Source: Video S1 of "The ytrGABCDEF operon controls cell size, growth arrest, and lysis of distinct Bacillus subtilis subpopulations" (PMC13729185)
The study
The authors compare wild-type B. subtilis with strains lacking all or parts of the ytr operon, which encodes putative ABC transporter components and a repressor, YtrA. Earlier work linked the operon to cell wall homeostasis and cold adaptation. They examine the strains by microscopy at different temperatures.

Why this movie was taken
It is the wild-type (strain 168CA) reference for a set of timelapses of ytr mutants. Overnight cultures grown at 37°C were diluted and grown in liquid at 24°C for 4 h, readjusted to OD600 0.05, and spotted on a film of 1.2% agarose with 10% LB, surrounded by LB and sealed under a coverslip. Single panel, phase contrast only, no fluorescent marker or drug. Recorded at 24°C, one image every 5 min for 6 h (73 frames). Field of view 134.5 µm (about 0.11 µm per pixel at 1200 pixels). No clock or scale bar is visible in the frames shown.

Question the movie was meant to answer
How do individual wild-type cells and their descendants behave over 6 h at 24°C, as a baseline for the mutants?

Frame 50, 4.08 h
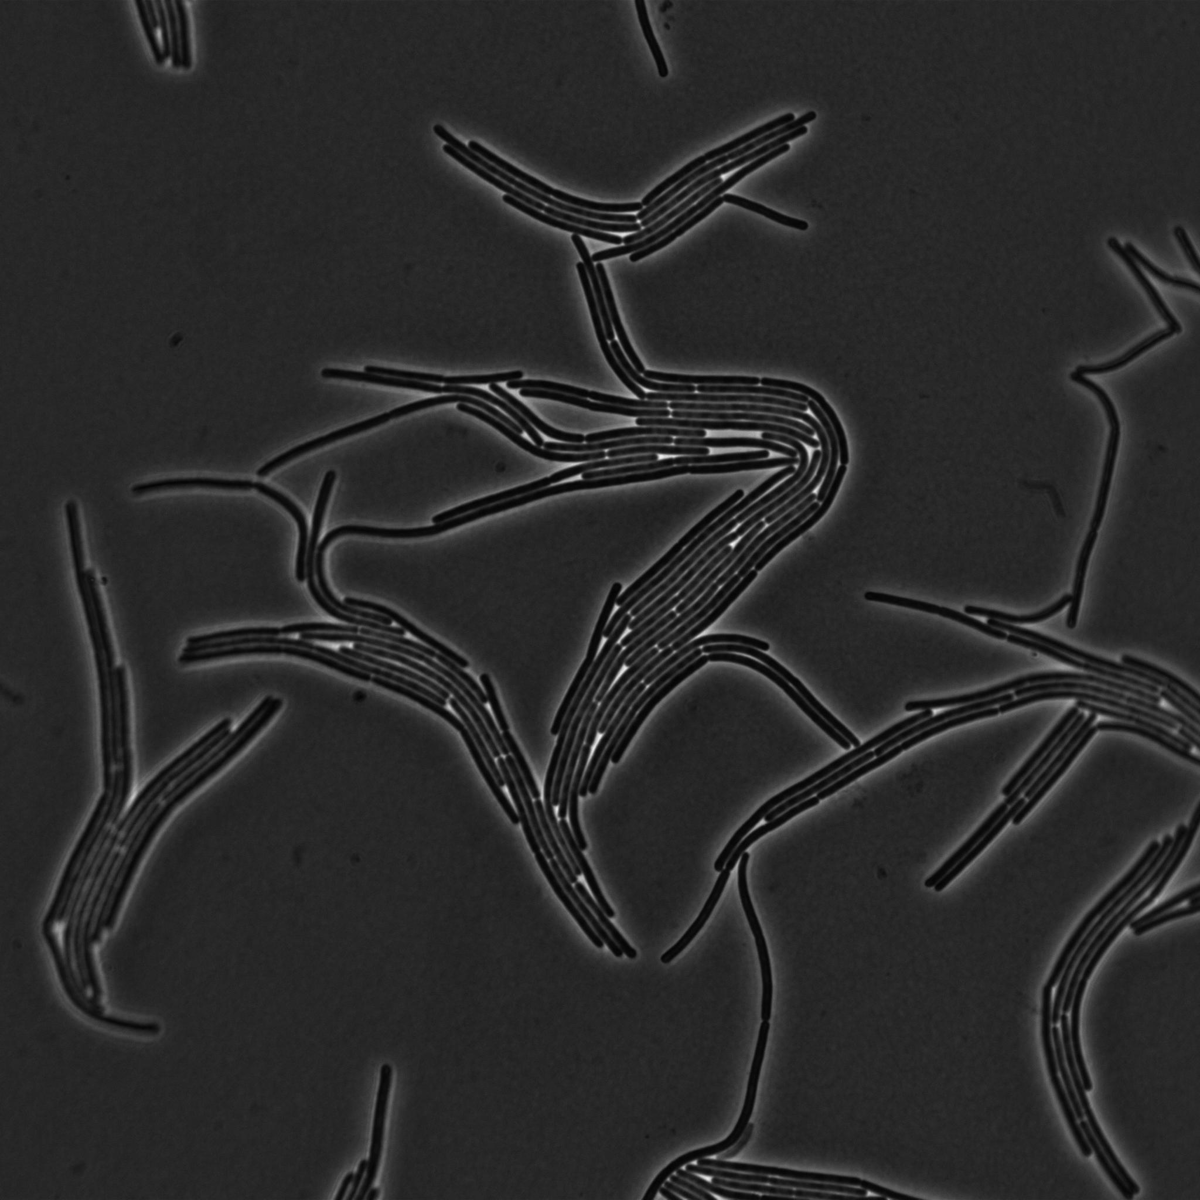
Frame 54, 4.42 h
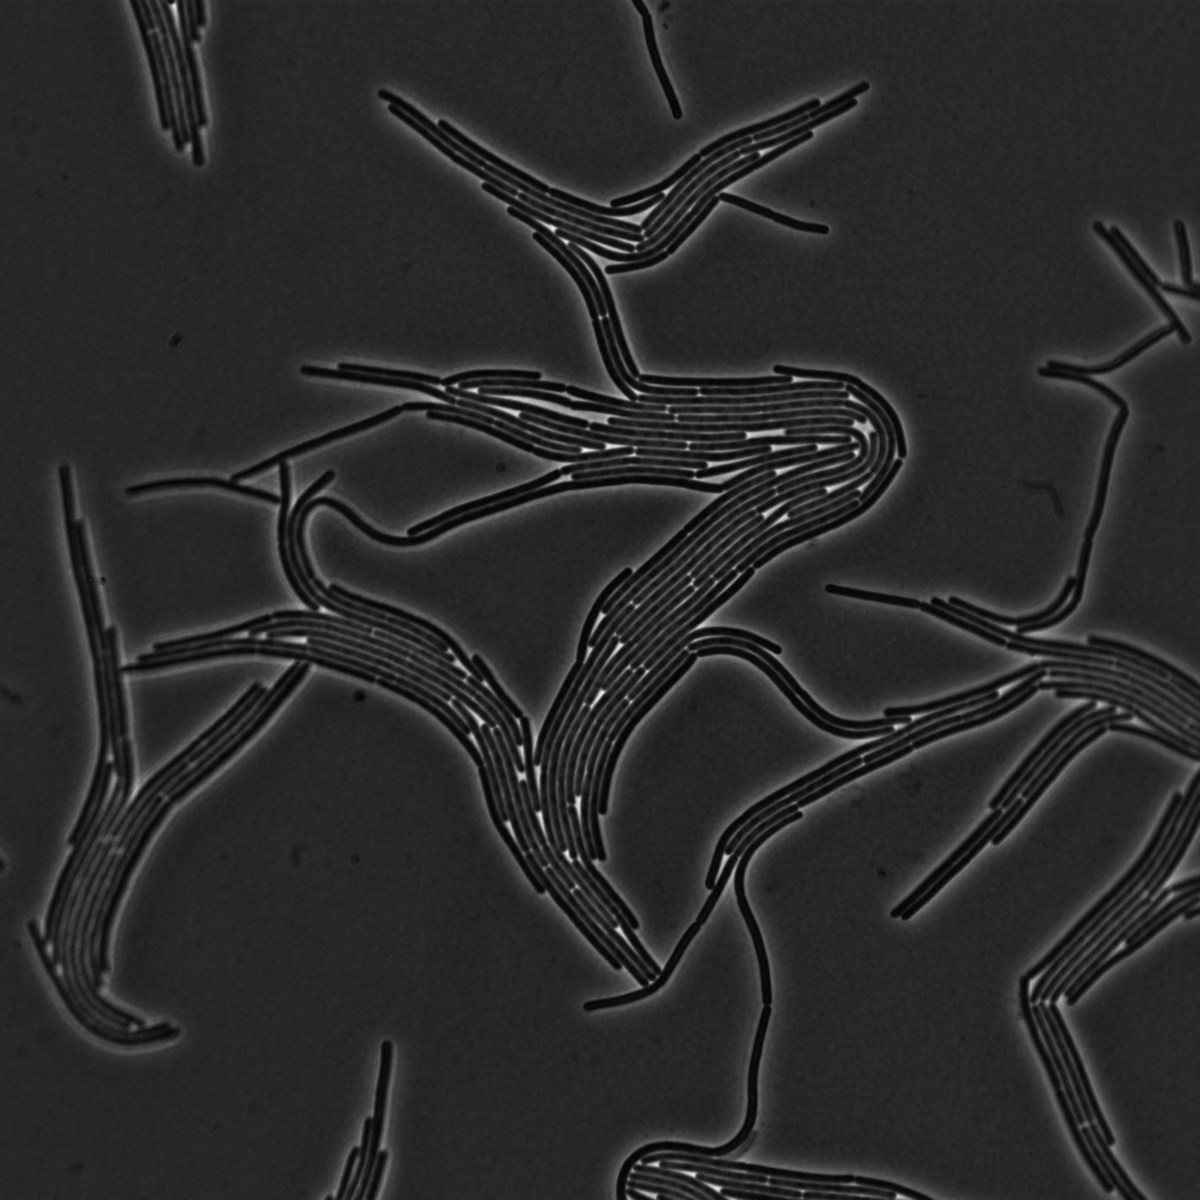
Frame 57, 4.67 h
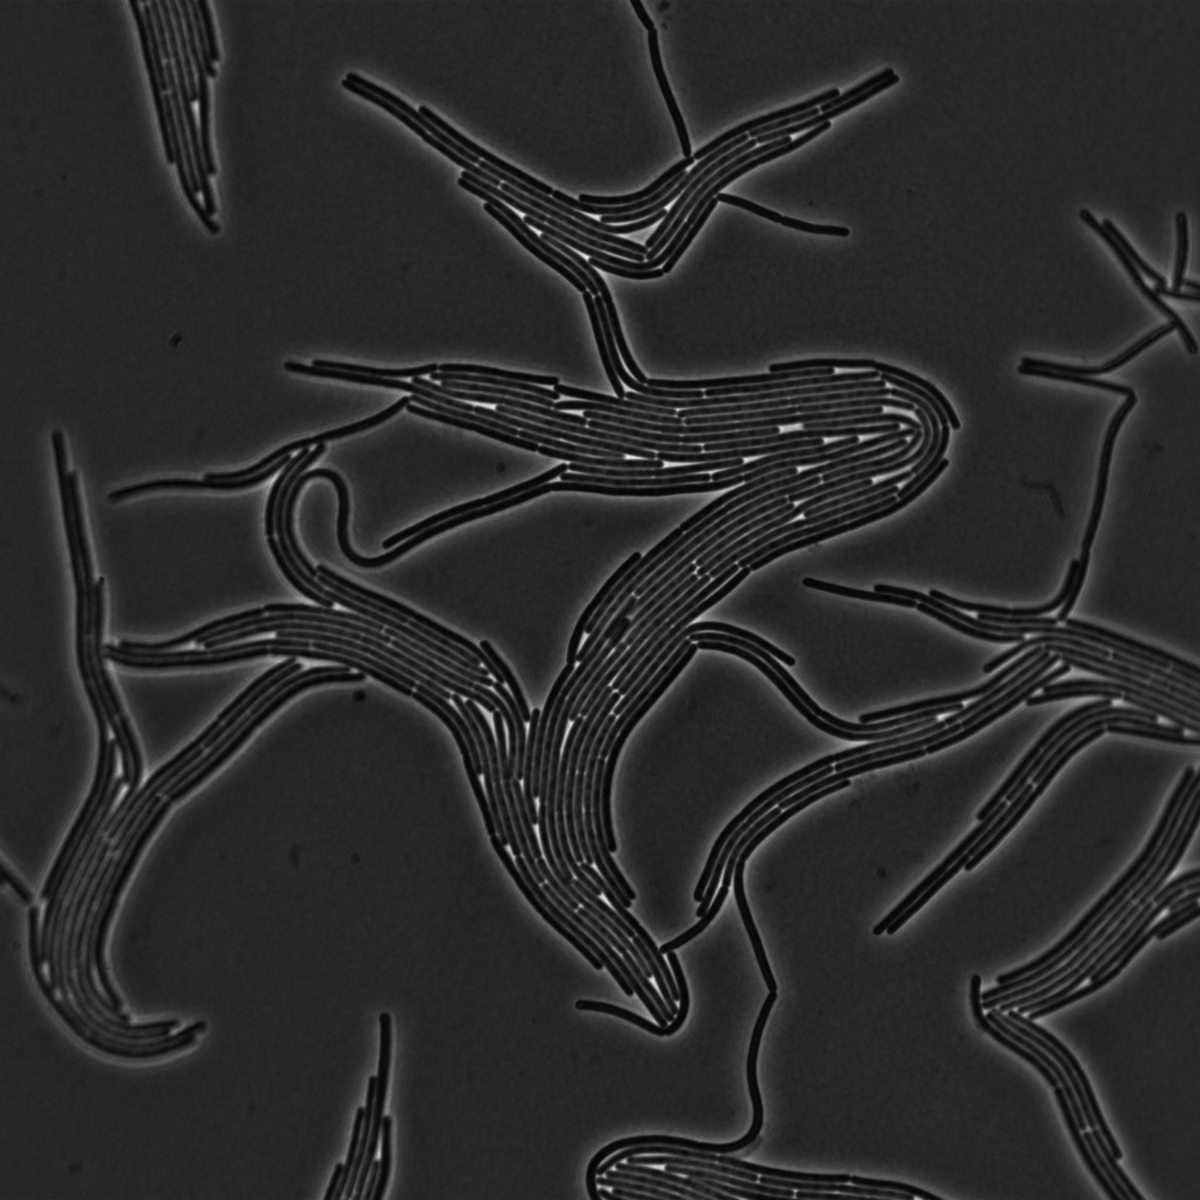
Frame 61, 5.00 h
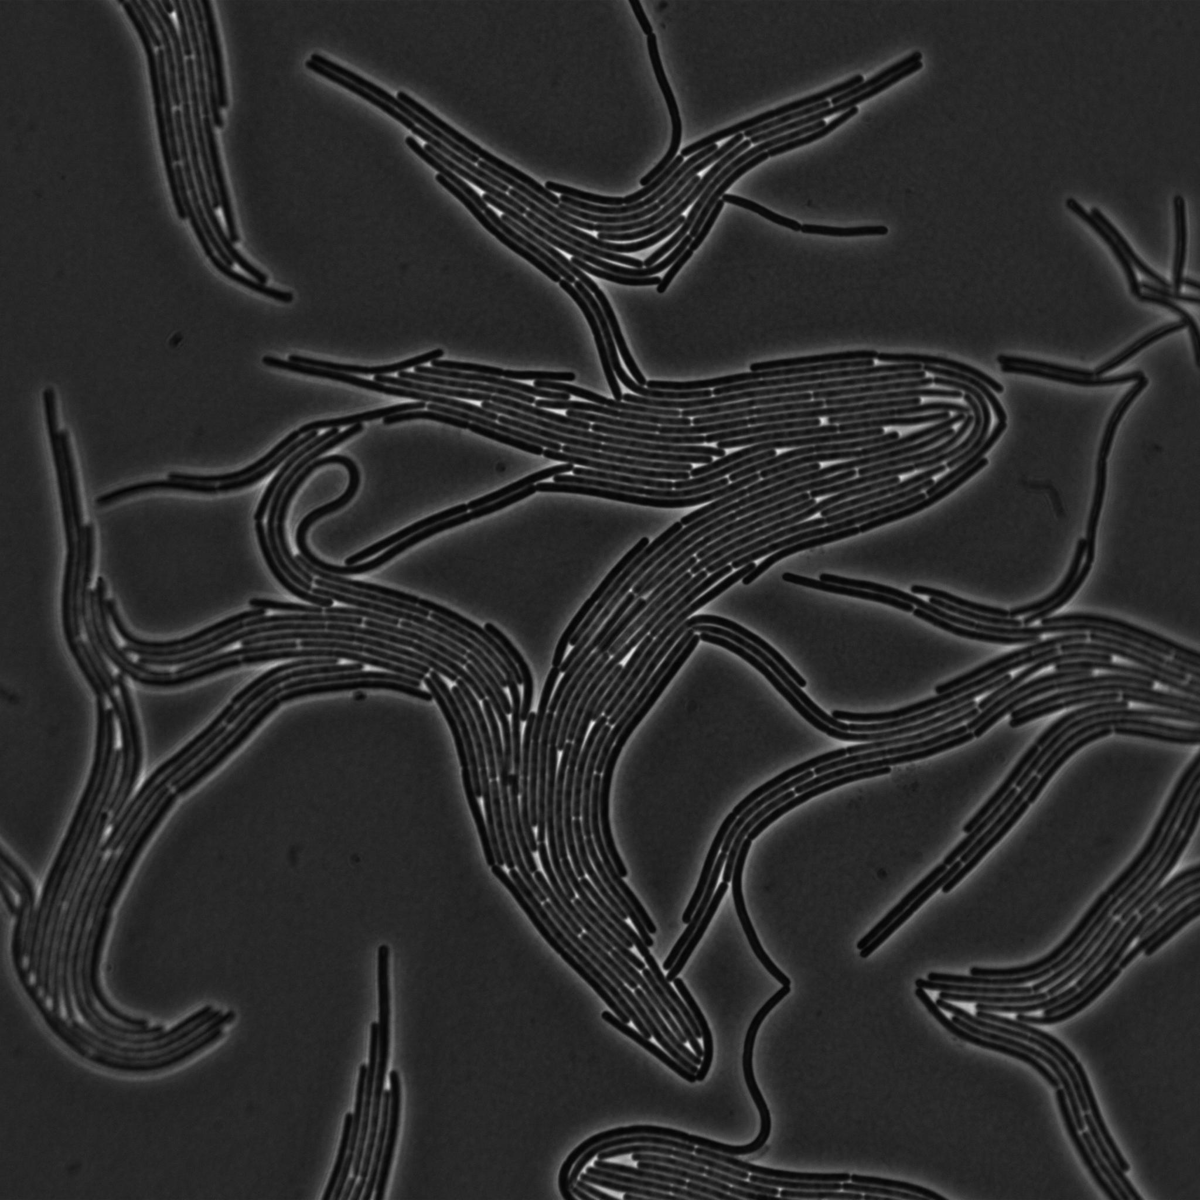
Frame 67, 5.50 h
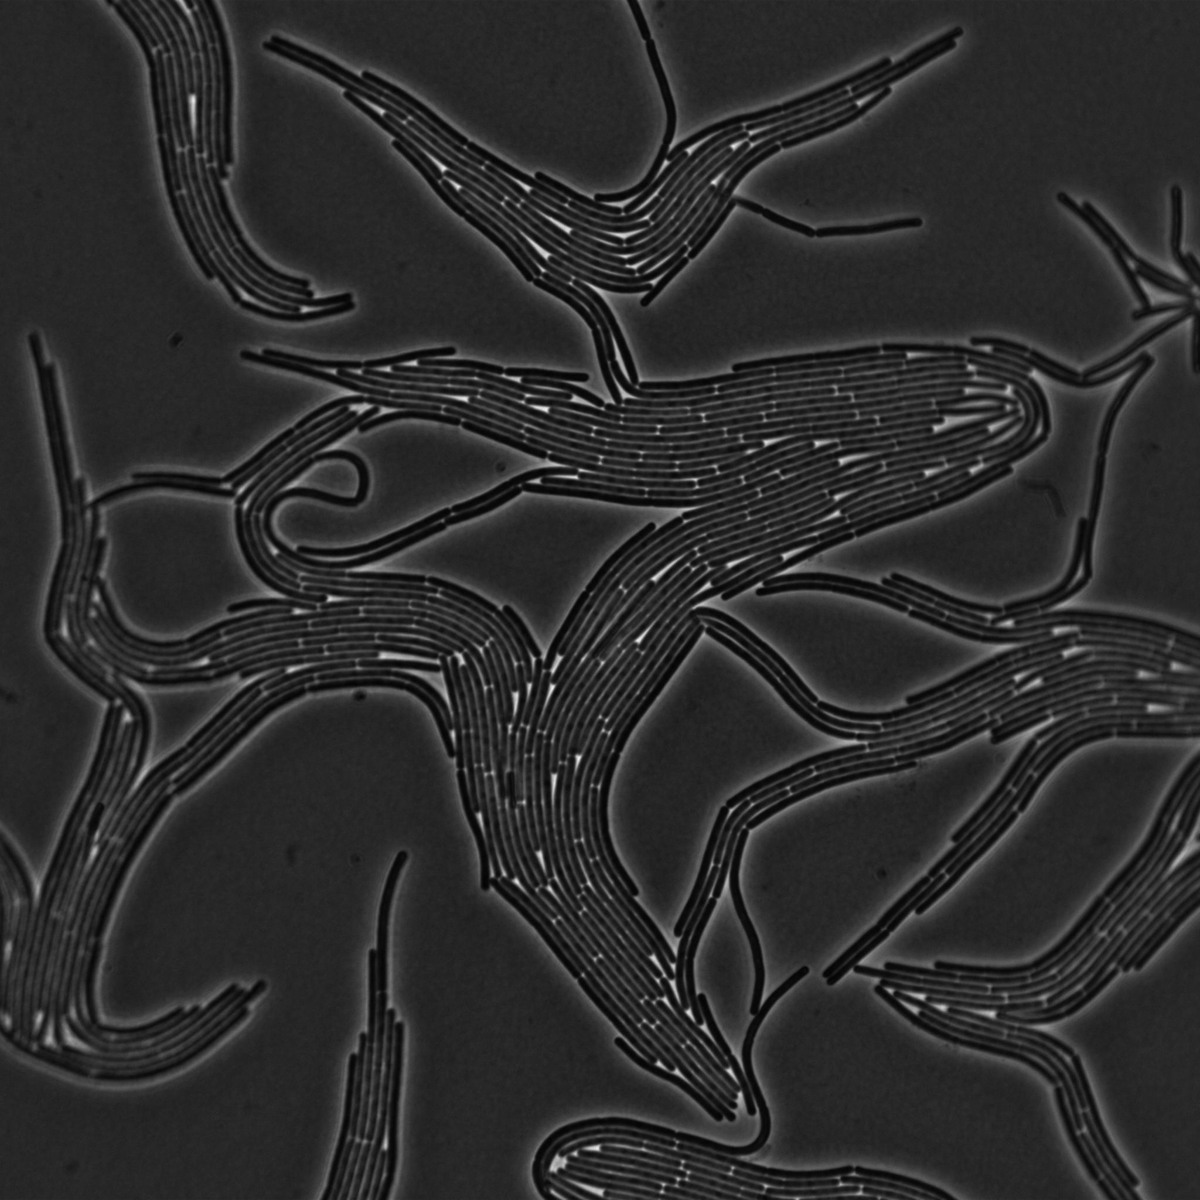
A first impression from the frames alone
Wild-type growth drops by more than half within about 15 min, with no visible damage. Seen: bundles expand steadily until about 4.67 h. After about 4.75 h the outlines barely advance between successive frames, although much of the field is still empty. My earlier estimates put the doubling time near 0.9 h before and near 2 h by 5.0 h. Inference: so sharp a change looks more like a metabolic switch than gradual jamming, for example exhaustion of a preferred nutrient, the onset of oxygen limitation or a stringent response. A drop in stage temperature is an uncontrolled alternative. This matters because mutants compared after 4.75 h could differ only in how much biomass they had built by then.

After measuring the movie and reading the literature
Wild-type growth drops threefold within ten minutes
In the one wild-type movie, after almost five hours of steady growth the colonies slow about threefold within roughly ten minutes and then keep creeping; the cause was not measured, but cells using up a shared resource such as oxygen in a sealed slide fits best.

What cannot be tested comes first: no file records oxygen, nutrients, temperature or a stringent-response marker, and there is one wild-type movie. The cause below is inference.

The slowdown itself is real in that movie. Cells grow at about one doubling per hour and, near 4.8 h, change to about a third of that rate. Total cell area is fitted better by two straight lines than by a smooth curve, breaking at frame 58.5 with rates of 1.05 and 0.35 doublings per hour. Local spreading inside dense bundles, which does not depend on cells crossing the field edge, reads 0.97, 0.55 and 0.25 in three consecutive intervals.

It is less uniform than 'all lineages'. Three of three broad areas break at frames 57.5-58.75, but the top bundle alone does not reject a curve. Four of seven flow boxes drop at frames 58-59; two are too noisy, one is erratic, and the left groups briefly rebound. Area growth also dips at frames 54-56. Thin chains, including the open-ended one, were not measured.

A recording fault is unlikely: debris drift per frame is nearly unchanged and focus is stable. Crowding is unlikely at 22% cover. Cooling to 11-15 degrees would be needed and is unlogged.

Among five of nine companion movies, all mutants, only delta-ytrAE repeats an abrupt drop (frame 69, 0.99 to 0.54), in a window chosen after seeing it. The whole-operon deletion slows gradually, delta-ytrA mildly, and delta-ytrABE and delta-ytrC not at all. So this is not a fixed-clock event, and biomass in the field does not set it either: 3,950 square microns in wild type, 1,700 in delta-ytrAE, none by 2,686 in delta-ytrABE.

The chamber is a gene frame filled with LB and sealed with a coverslip. A rough budget puts oxygen demand within a factor of several of the dissolved stock. I give oxygen exhaustion about 50%, nutrient exhaustion about 30%, cooling about 10%. The 'metabolic switch' reading is therefore only partly supported.

The passages I read and Fig. S11 do not report growth rate. Declining oxygen under sealed pads is a known concern, and local depletion by B. subtilis microcolonies has been modelled. What remains is the measured time, speed and size of one drop. Its use is practical: comparisons with this movie after about 4.8 h may mix genotype with chamber state. Replicates, logged temperature, an oxygen dye, a gas-permeable cover and varied inoculum would decide it.

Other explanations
(1) Exhaustion of a preferred nutrient in the 10% LB film, with or without a stringent response: about 30%. For: E. coli slows immediately on a switch to spent medium. Against: full LB surrounds the small film; field biomass at the drop differs more than twofold. Not excluded. (2) Stage cooling: about 10%. Needs about 9-13 C of cooling to reach 11-15 C within two frames, with no drift or focus jump; no log, and a slide-specific fault would also explain absence in other movies. (3) Crowding or jamming: under 5%; a gradual decline is expected and cover is 22%; the whole-operon deletion with the same area at frame 59 (3,981 um2) slows later. (4) Changed frame interval or export fault: under 3%; debris drift per frame unchanged, although drift need not scale with time. (5) Light damage: under 3%; delta-ytrABE and delta-ytrC do not slow under the same stated schedule.

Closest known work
Nearest: PMC3073907 (opened, passages): sealed agar pads leave cells in gradually declining oxygen. Same chamber problem; differs in being mycobacteria, a stated concern rather than a measured growth drop. PMC13692229 (opened, passages): B. subtilis microcolonies, imposed oxygen drop, model of local depletion, membrane hyperpolarisation; no growth-rate break in what I read. It cites Arjes et al. 2020 for B. subtilis depleting oxygen by respiration, which I could not find. PMC13543884 (opened, passages): gene-frame pads for B. subtilis, lists adequate oxygen as a requirement. PMC9719910 (opened, passages): immediate slowing of E. coli in spent medium, imposed switch. Left as new: only the measured time, speed and size of the drop in this one wild-type field.

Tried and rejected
Thin-chain axial strain failed. First masks gave false jumps at frames 65-66 and 71-72 from a one-grey-level background shift, fixed in checks. Fixed background range failed on delta-ytrAE, redone. V-shaped debris tracker jumped as cells neared, discarded. Bright-junction density rises 5.2 to 7.0 per 1000 px before the drop, then stays near 7.1, so no claim of extra division afterwards. The narrow window showing the delta-ytrAE drop was chosen after seeing it; the wide window preferred a curve with a fitted break at 56.75.

